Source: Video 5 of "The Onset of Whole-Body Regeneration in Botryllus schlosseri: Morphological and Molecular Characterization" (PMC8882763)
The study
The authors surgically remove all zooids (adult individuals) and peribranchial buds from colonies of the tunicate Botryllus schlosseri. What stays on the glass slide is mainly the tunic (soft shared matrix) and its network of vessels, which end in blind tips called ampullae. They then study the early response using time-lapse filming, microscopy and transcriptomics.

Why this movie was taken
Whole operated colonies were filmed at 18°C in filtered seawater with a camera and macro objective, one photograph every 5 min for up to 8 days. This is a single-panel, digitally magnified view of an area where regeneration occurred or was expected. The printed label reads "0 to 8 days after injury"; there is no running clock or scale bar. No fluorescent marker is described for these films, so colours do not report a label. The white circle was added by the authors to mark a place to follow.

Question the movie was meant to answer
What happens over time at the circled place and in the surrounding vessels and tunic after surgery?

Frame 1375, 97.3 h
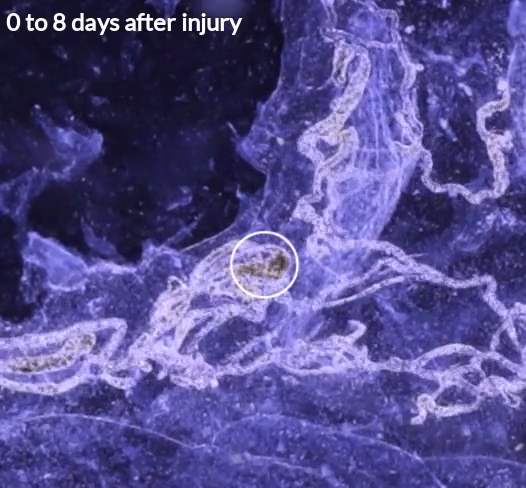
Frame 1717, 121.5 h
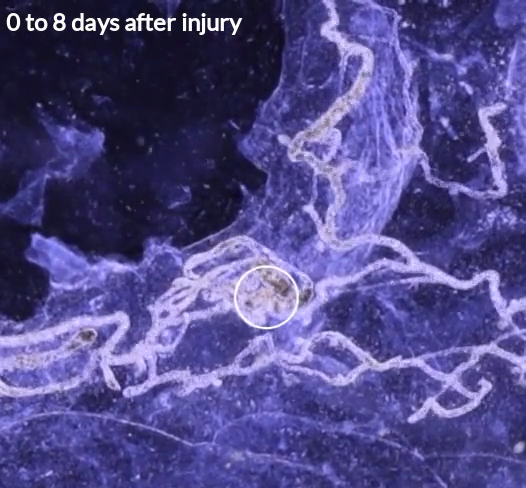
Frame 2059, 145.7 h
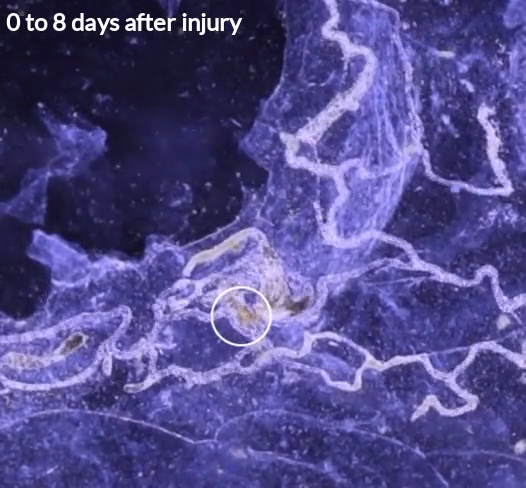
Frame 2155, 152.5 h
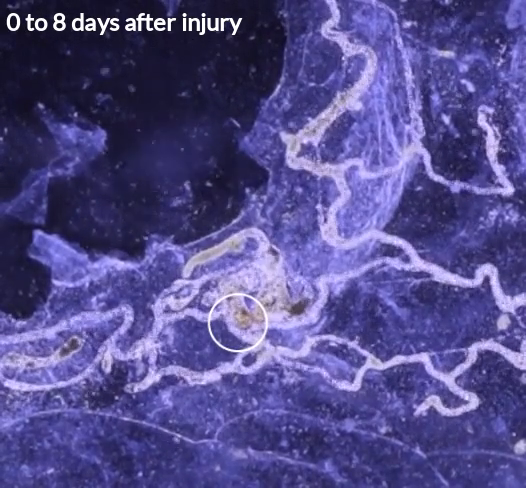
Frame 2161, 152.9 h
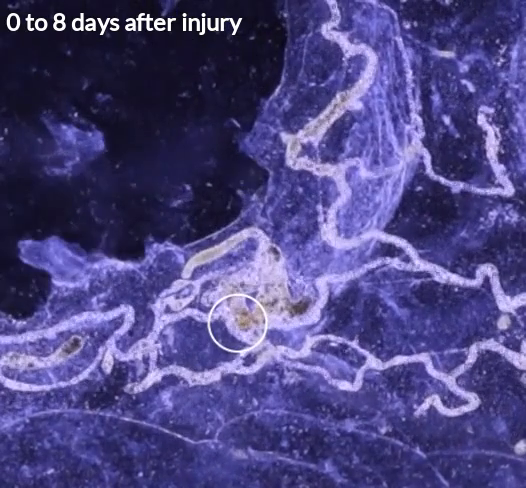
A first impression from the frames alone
The upper vessel group appears to form or reopen a link with the far trunk, leaving a short-lived blind spur at the elbow. Seen: near 97 h the upper tube is a sinuous strand with no clear continuation at its lower end. From about 104 to 121 h its lower end meets the far trunk, and by 131 to 137 h the two look like one smooth tube of even width. A short blind spur projects at the elbow from about 121 h and is gone by about 143 h. Brown contents appear in the upper tube around 120 to 126 h, after the apparent meeting. Established (background and notes): the remnant starts as a branching network and keeps blood cells. Inference: this looks like an anastomosis or a reopened collapsed link, followed by resorption of the unused tip. The notes mainly describe pruning, so a remnant that also makes connections would be a different behaviour. Overlap in depth is not excluded.

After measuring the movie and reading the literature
Parallel vessel loop loses one arm
In a sea-squirt colony stripped of its individuals, two vessel groups already joined by a small two-armed loop end up joined by one arm, because the other arm thins, breaks and shrinks to a stump; no new connection is needed in the window the first reader named.

Two limits come first. No movie here can show whether these vessels share an open lumen, and no movie of an unoperated colony was examined. What follows is geometry seen from above.

When a Botryllus colony loses its zooids, its vessels contract into a tangle and then thin into a simpler net. The first reader saw an upper tube and a far trunk apparently become joined between 97 and 121 h, leaving a brief blind spur. That would mean the remnant makes connections as well as losing them.

Enlarged frames give a different order. From about 76 h the upper tube already reaches the trunk by two parallel limbs around a small dark slit. A path test along each limb found weakest points of 0.78 (right) and 0.82 (left) at 92 h, and 0.88 and 0.83 at 97 h, where 0 is dark tunic and 1 bright vessel. The left limb gave weaker single values, 0.56 at 88 h and 0.53 at 100 h. The same test found the break that can be seen later: left 0.29 at 131 h and 0.07 at 160 h. The reader's own refuting condition is met in projection.

The spur is what remains of the left limb. Its upper half narrows from 8 to 5 px between 108 and 118 h, becomes a thread and breaks. The lower stump swings towards the surviving limb and is still clear at 160 h. An earlier claim that the right limb widens is withdrawn: a repeat measurement did not uphold it.

This is loss of one arm of a loop. By eye, 5 of 7 loops followed in this movie lost an arm by 192 h; 2 of 7 kept both. In 2 of the 5 the lost arm had earlier looked thicker, so I claim no rule about which arm survives, and no cause. At least two arms in Video3 go the same way. Video4 gave no clear case and Video2 is the same colony at lower magnification. Brown contents across the junction suggest a shared lumen, but colour changes in upper tube and trunk correlate only at 0.15.

The source paper mentions vascular remodelling generally, not this site, and the figures viewed do not show it. Post-ablation regression in this species is published, as is stump fusion; arm loss is well described in fish and mouse. A decisive test would be dye in the trunk with optical sections of both arms at 90 and 115 h.

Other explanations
1. New anastomosis at 97-121 h (first reader): about 3%. Both arms are already continuous at 76-97 h, which meets the reader's refuting condition. No approaching free tip was seen.

2. A collapsed link reopens: about 5% as the sole account. For: the right arm has low contrast before about 96 h in one row and one width measure rose. Against: the repeat measure found 10-13 px from 84 h, and the left arm already joined the groups.

3. Tubes crossing at different depths: about 5%. For: projection only; upper tube-trunk colour correlation only 0.15. Against: smooth elbow, joint movement, brown contents spanning the junction.

4. Focus, drift or splice artefact: under 2%.

5. An earlier joining of the two groups at 25-73 h is outside this window and unresolved: separate but for fine strands at 13-27 h, then an overlapping tangle.

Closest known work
Nearest: PMC8675491 (opened, passages). Same species and surgery: vessels undergo "characteristic global regression, followed by vessel re-extension", later constriction. Left as new: only the arm-by-arm description of loop loss, in one movie; its supplementary videos were not seen and may show it.

PMC4401640 (opened, passages): mouse retina and zebrafish regression by selection, stenosis, retraction, resolution, "anastomosis in reverse". Same order of shapes; different animals, cell resolution.

PMC3795766 (opened, passages): in the zebrafish eye one arm of a Y junction collapses, detaches and regresses. Same shape change; different animal.

PMC3419171 (abstract only): flow-driven pruning of loops in zebrafish midbrain.

PMC4173039 (opened, passages): B. schlosseri regenerating vessel stumps meet and fuse, so making connections is known. PMC3988187 (opened, passages): fused ampullae remodel into vessels.

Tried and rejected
Looked for a free tip or gap at 76-110 h: none. Tested disappearance of the spur by 143 h: rejected. Tested drift and splices. Colour of contents as sign of shared lumen: weak, with upper tube-trunk only 0.15. Widening of the surviving arm: claimed from a check, not upheld by a check, withdrawn. Rule that the thinner arm is lost: fails in 2 of 5. Left-minus-gap contrast before about 90 h set aside because of the 72.6 h camera step and blurred slit. Traced back to 0 h for the first joining: not resolvable.

